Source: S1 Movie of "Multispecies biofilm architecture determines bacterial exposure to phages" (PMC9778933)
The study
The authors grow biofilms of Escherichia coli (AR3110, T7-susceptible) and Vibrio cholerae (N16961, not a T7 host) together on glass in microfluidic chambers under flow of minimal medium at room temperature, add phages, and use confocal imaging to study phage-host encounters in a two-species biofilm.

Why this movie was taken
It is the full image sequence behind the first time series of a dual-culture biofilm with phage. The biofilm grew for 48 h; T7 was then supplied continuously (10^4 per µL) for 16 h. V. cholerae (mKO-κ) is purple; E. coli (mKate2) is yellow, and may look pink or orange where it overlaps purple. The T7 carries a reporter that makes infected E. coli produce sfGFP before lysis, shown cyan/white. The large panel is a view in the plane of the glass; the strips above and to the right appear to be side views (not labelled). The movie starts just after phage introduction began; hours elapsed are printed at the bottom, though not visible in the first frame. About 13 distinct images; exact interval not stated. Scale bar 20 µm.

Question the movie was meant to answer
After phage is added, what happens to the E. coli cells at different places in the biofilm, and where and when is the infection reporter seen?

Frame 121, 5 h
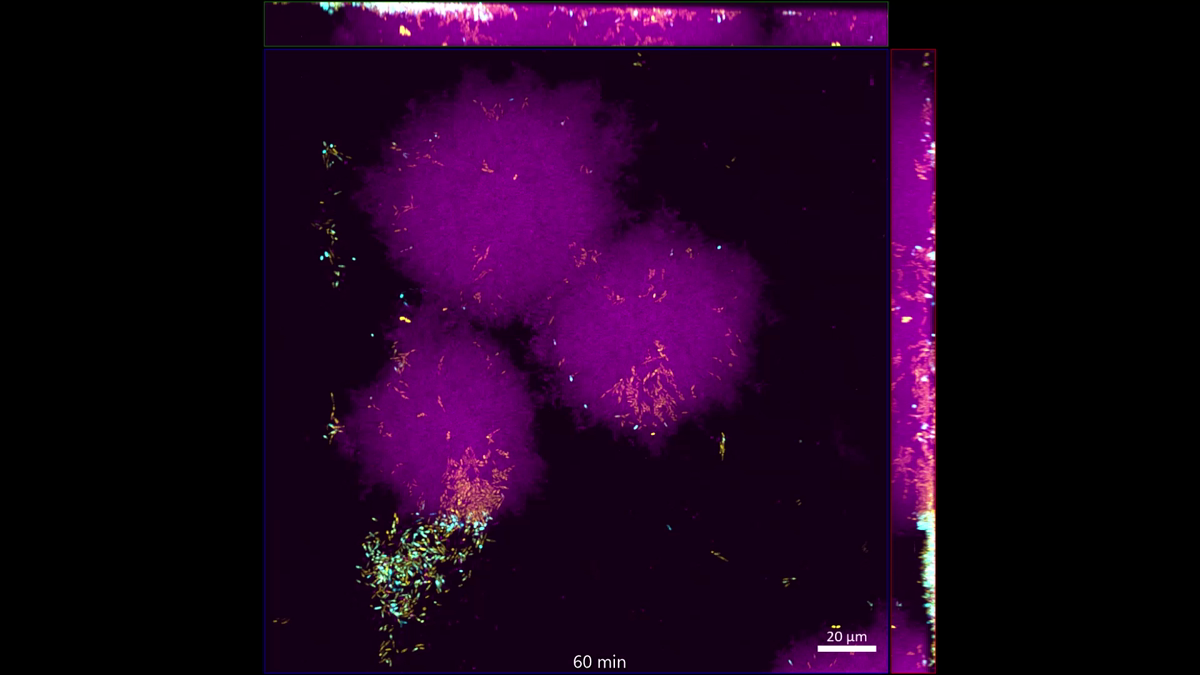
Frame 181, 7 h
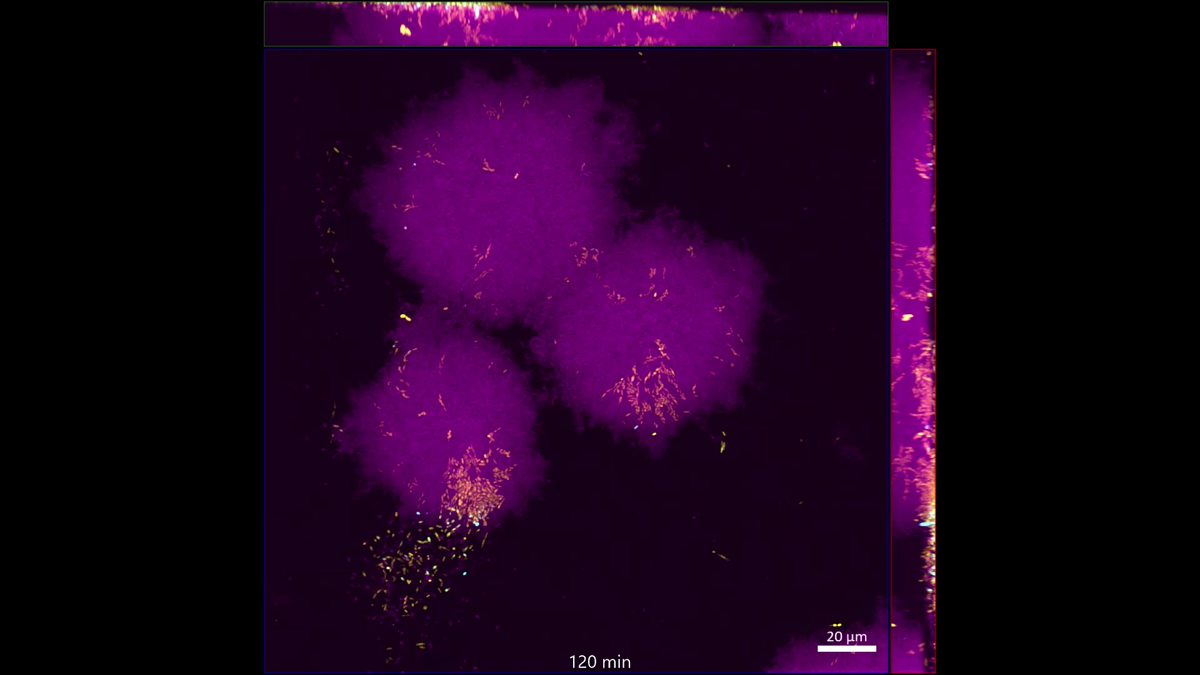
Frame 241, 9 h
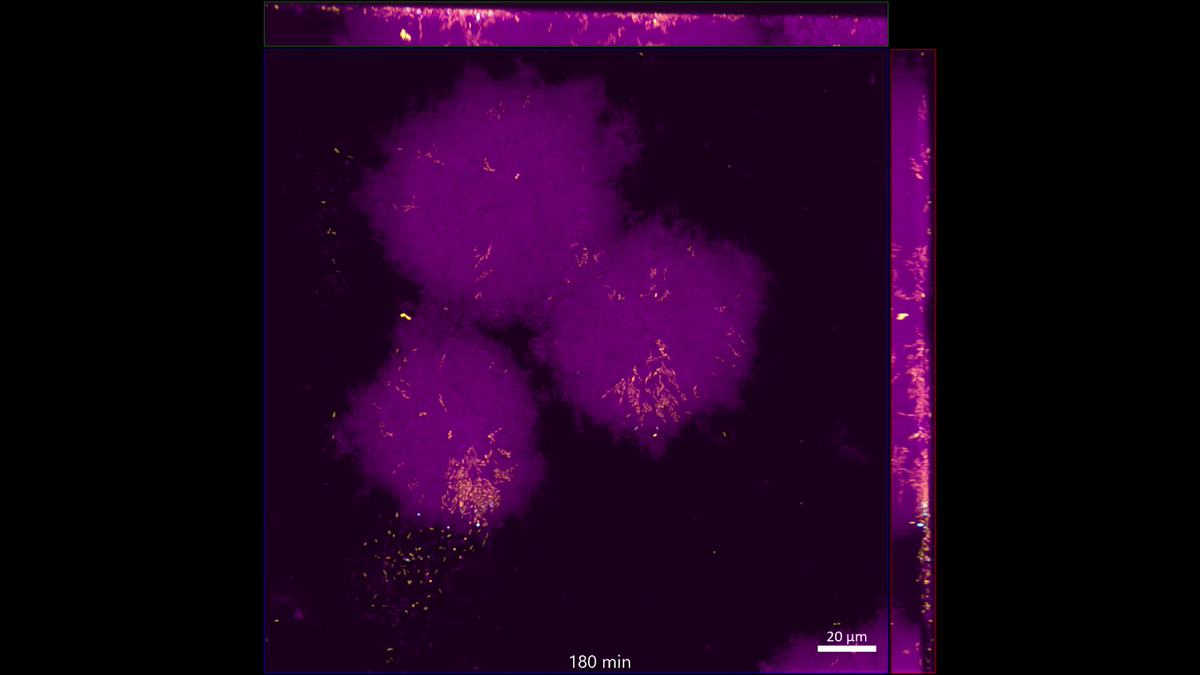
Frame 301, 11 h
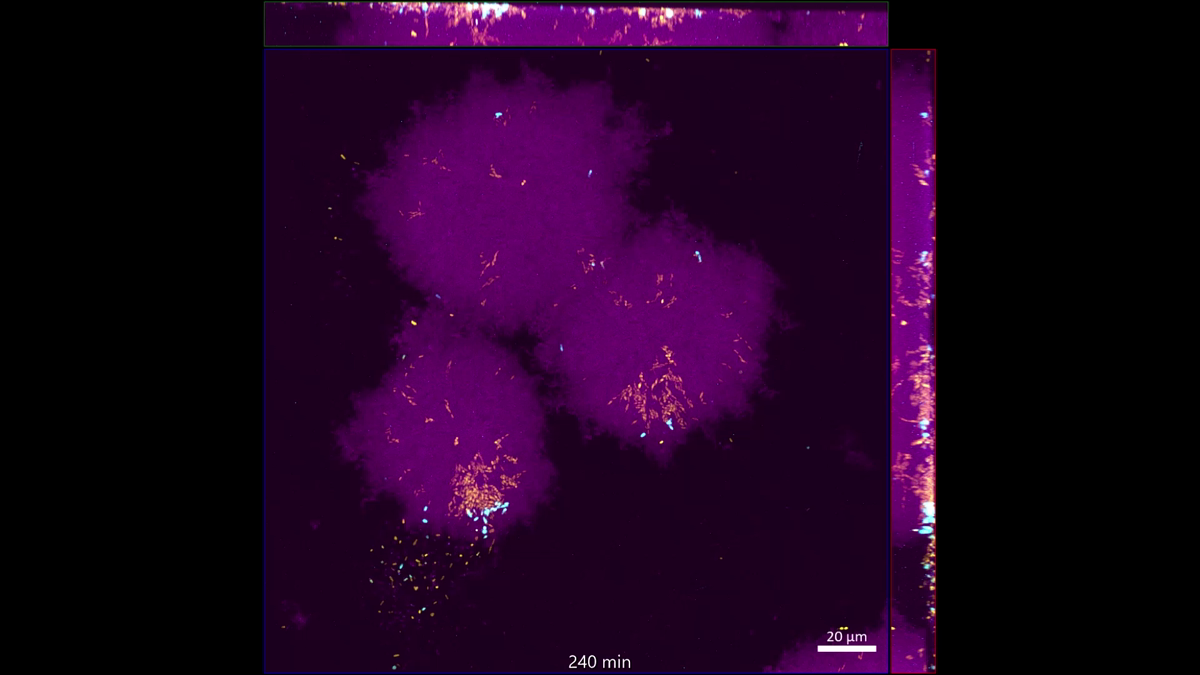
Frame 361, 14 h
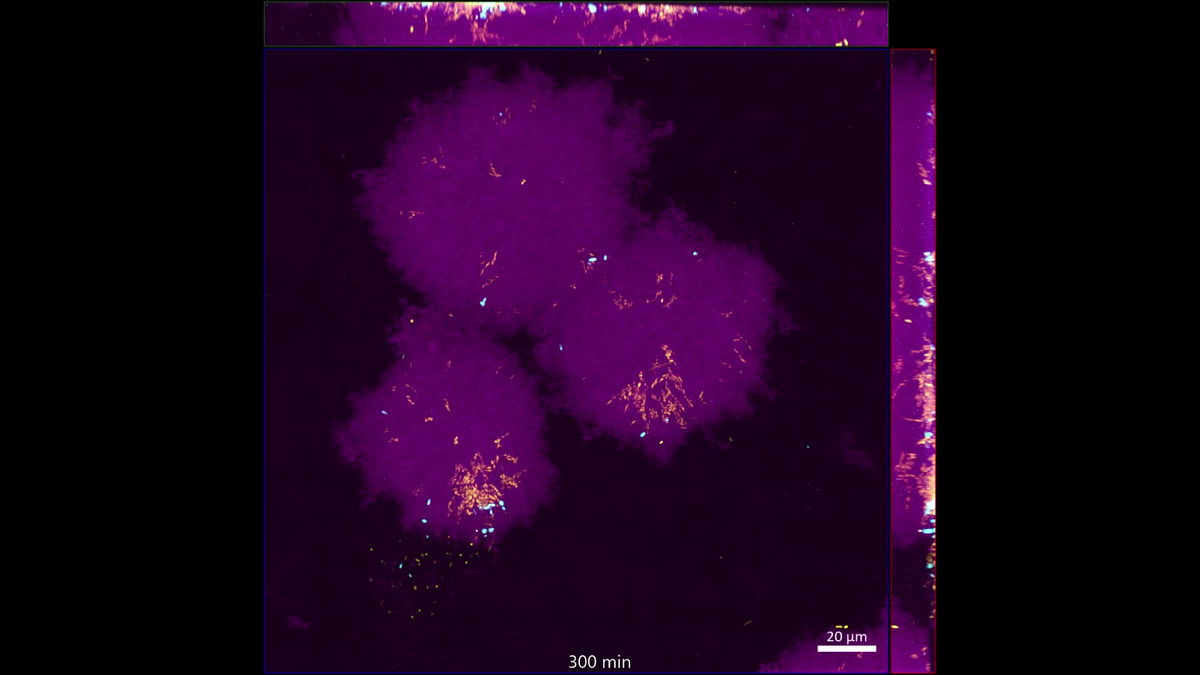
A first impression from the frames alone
A few margin E. coli hold sfGFP for hours without disappearing, apparently to 16 h. Seen: three positions carry sfGFP from about 60 min to 330 min, and cells lie at about the same places at 16 h, while most cells lit early vanish within an hour or two. Established: productive T7 infection normally ends in lysis, and T7 degrades host DNA. Inference: these may be stalled infections in starved cells, infections that fail to lyse, or dead envelopes keeping stable sfGFP within V. cholerae matrix. If alive, they could be delayed phage sources at the shelter's edge. Identity across the 10.5 h gap is unproven.

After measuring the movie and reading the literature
Three phage-infected spots stay lit for hours
In one field of view, 3 of 68 spots carrying the virus-infection signal at one hour, all at the edge of cholera-bacterium colonies, were still lit at the same places four and a half hours later while the other 65 were not, and whether those E. coli cells were alive was never tested.

What cannot be said comes first. No dye, capsid label or release measurement exists for this movie, so whether the lit cells are alive, stalled or dead is untested. There is one field and no second movie.

T7 normally ends in lysis; in the paper's well-mixed test, titre rises by about 30 min. The movie is 13 still images. I registered them on embedded E. coli and unmixed cyan from yellow and purple. Of 68 cyan objects at 60 min, 3 are still lit at 330 min, against 1% at displaced positions. They are the first reader's three sites, and the only tracks of 120 min or more. They move less than 1 um, and the fan-margin cell keeps its rod shape. The third is a blob in a crowd, so only two are convincingly single cells.

Some measurements go against a simple story. At a strict brightness cut only 1 of 3 is lit in every independent image; the other two each dip once. At the loosest threshold 5 of 79 objects qualify, including one deep in a colony. The margin excess, 3 of 25 against 0 of 43, has p 0.046 with a band chosen afterwards and p 0.15 at that loosest setting. I do not claim a margin effect. Brightness trends are unusable: the 120 and 150 min images are almost certainly one acquisition shown twice, and many spots dim together at 180 min.

In the last image cyan cells lie 1.1 to 2.6 um outward of the predicted sites for 3 of 3. This fits colony expansion, but nothing was imaged between. The figure labels this same image '9 h', the movie '16 Hours', so its time is uncertain.

The cause is inference. The reporter uses the phi10 promoter, a late T7 promoter, so infection had advanced. sfGFP and mKate2 are both retained to 330 min, which speaks against an ordinary burst. A failed lysis leaving a dead or arrested intact body is the simplest guess; matrix-held ghosts come next, helped by a lower mKate2 estimate in two of three in the last image. Unlit bodies linger too, 28 of 46. Living, delayed phage sources have no positive support.

The paper does not discuss cells that stay lit, though two of the three sites show in Fig 1A. The nearest paper opened, from the same laboratory, already reports reporter-positive unlysed E. coli at 10 h. What is left as new is single-position persistence in three objects: a small, sound observation of a known kind.

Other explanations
1. Lysed or leaky envelopes held in V. cholerae matrix, still containing sfGFP: 0.27. For: predicted sites are 4-5 um inside the final colony edge; margin excess 3/25 against 0/43, p 0.046; lower mKate2 estimate in the last image. Against: soluble proteins should leave on lysis; A stays a rod.
2. Living stalled infections that may release phage later: 0.12. For: T7 stalls in deep-dormant E. coli. Against: phi10 expression means a late stage; glucose medium flows continuously; no delayed lysis is seen in 3 of 3.
3. Different cells taking turns: 0.07 for A and B, about 0.3 for C. For C: lit neighbours at other times. Against for A and B: stable centroid, isolation.
4. Display artefact or bleed-through as the whole cause: 0.03. Display changes alter brightness but not which positions are cyan.
Identity across the last gap: about 0.75 A, 0.85 B, 0.7 C, inferred.

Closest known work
PMC8346279 (opened) is nearest: same laboratory, same T7 phi10-sfGFP reporter. Ten hours after invasion, most remaining invading E. coli on phage-treated biofilms were sfGFP-positive, 'infected but not yet lysed', and may lyse or fail to divide. Same: reporter-positive unlysed cells long after exposure. Differs: single-species curli biofilm, stills, no tracking. Left as new: fixed-position persistence of 3 of 68 lit objects over 4.5 h in one dual-species field.
PMC10761892 (opened): T7 replicates in early stationary E. coli, hibernates in deep-dormant cultures. Differs: liquid, titres, no reporter.
PMC5014867 (opened): T4 hibernation before late expression; cites extended T7 latent periods in starved cells. Differs in phage and stage.
PMC7969764 (abstract only): gradual lysis of attached E. coli by T4. Differs in phage and method.

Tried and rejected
Brightening at 210 min as renewed synthesis: rejected, display shifts and a repeated image. Re-lit patch spots (562,348; 428,538; 411,577) as persistent: rejected, near zero in between. Unbroken signal in all three at a strict cut: rejected, 1 of 3. A margin effect: p 0.046, band chosen post hoc, lost at the loosest threshold (p 0.15); not claimed. Proven persistence to 16 h: rejected, unimaged gap and 9 h/16 h label conflict.

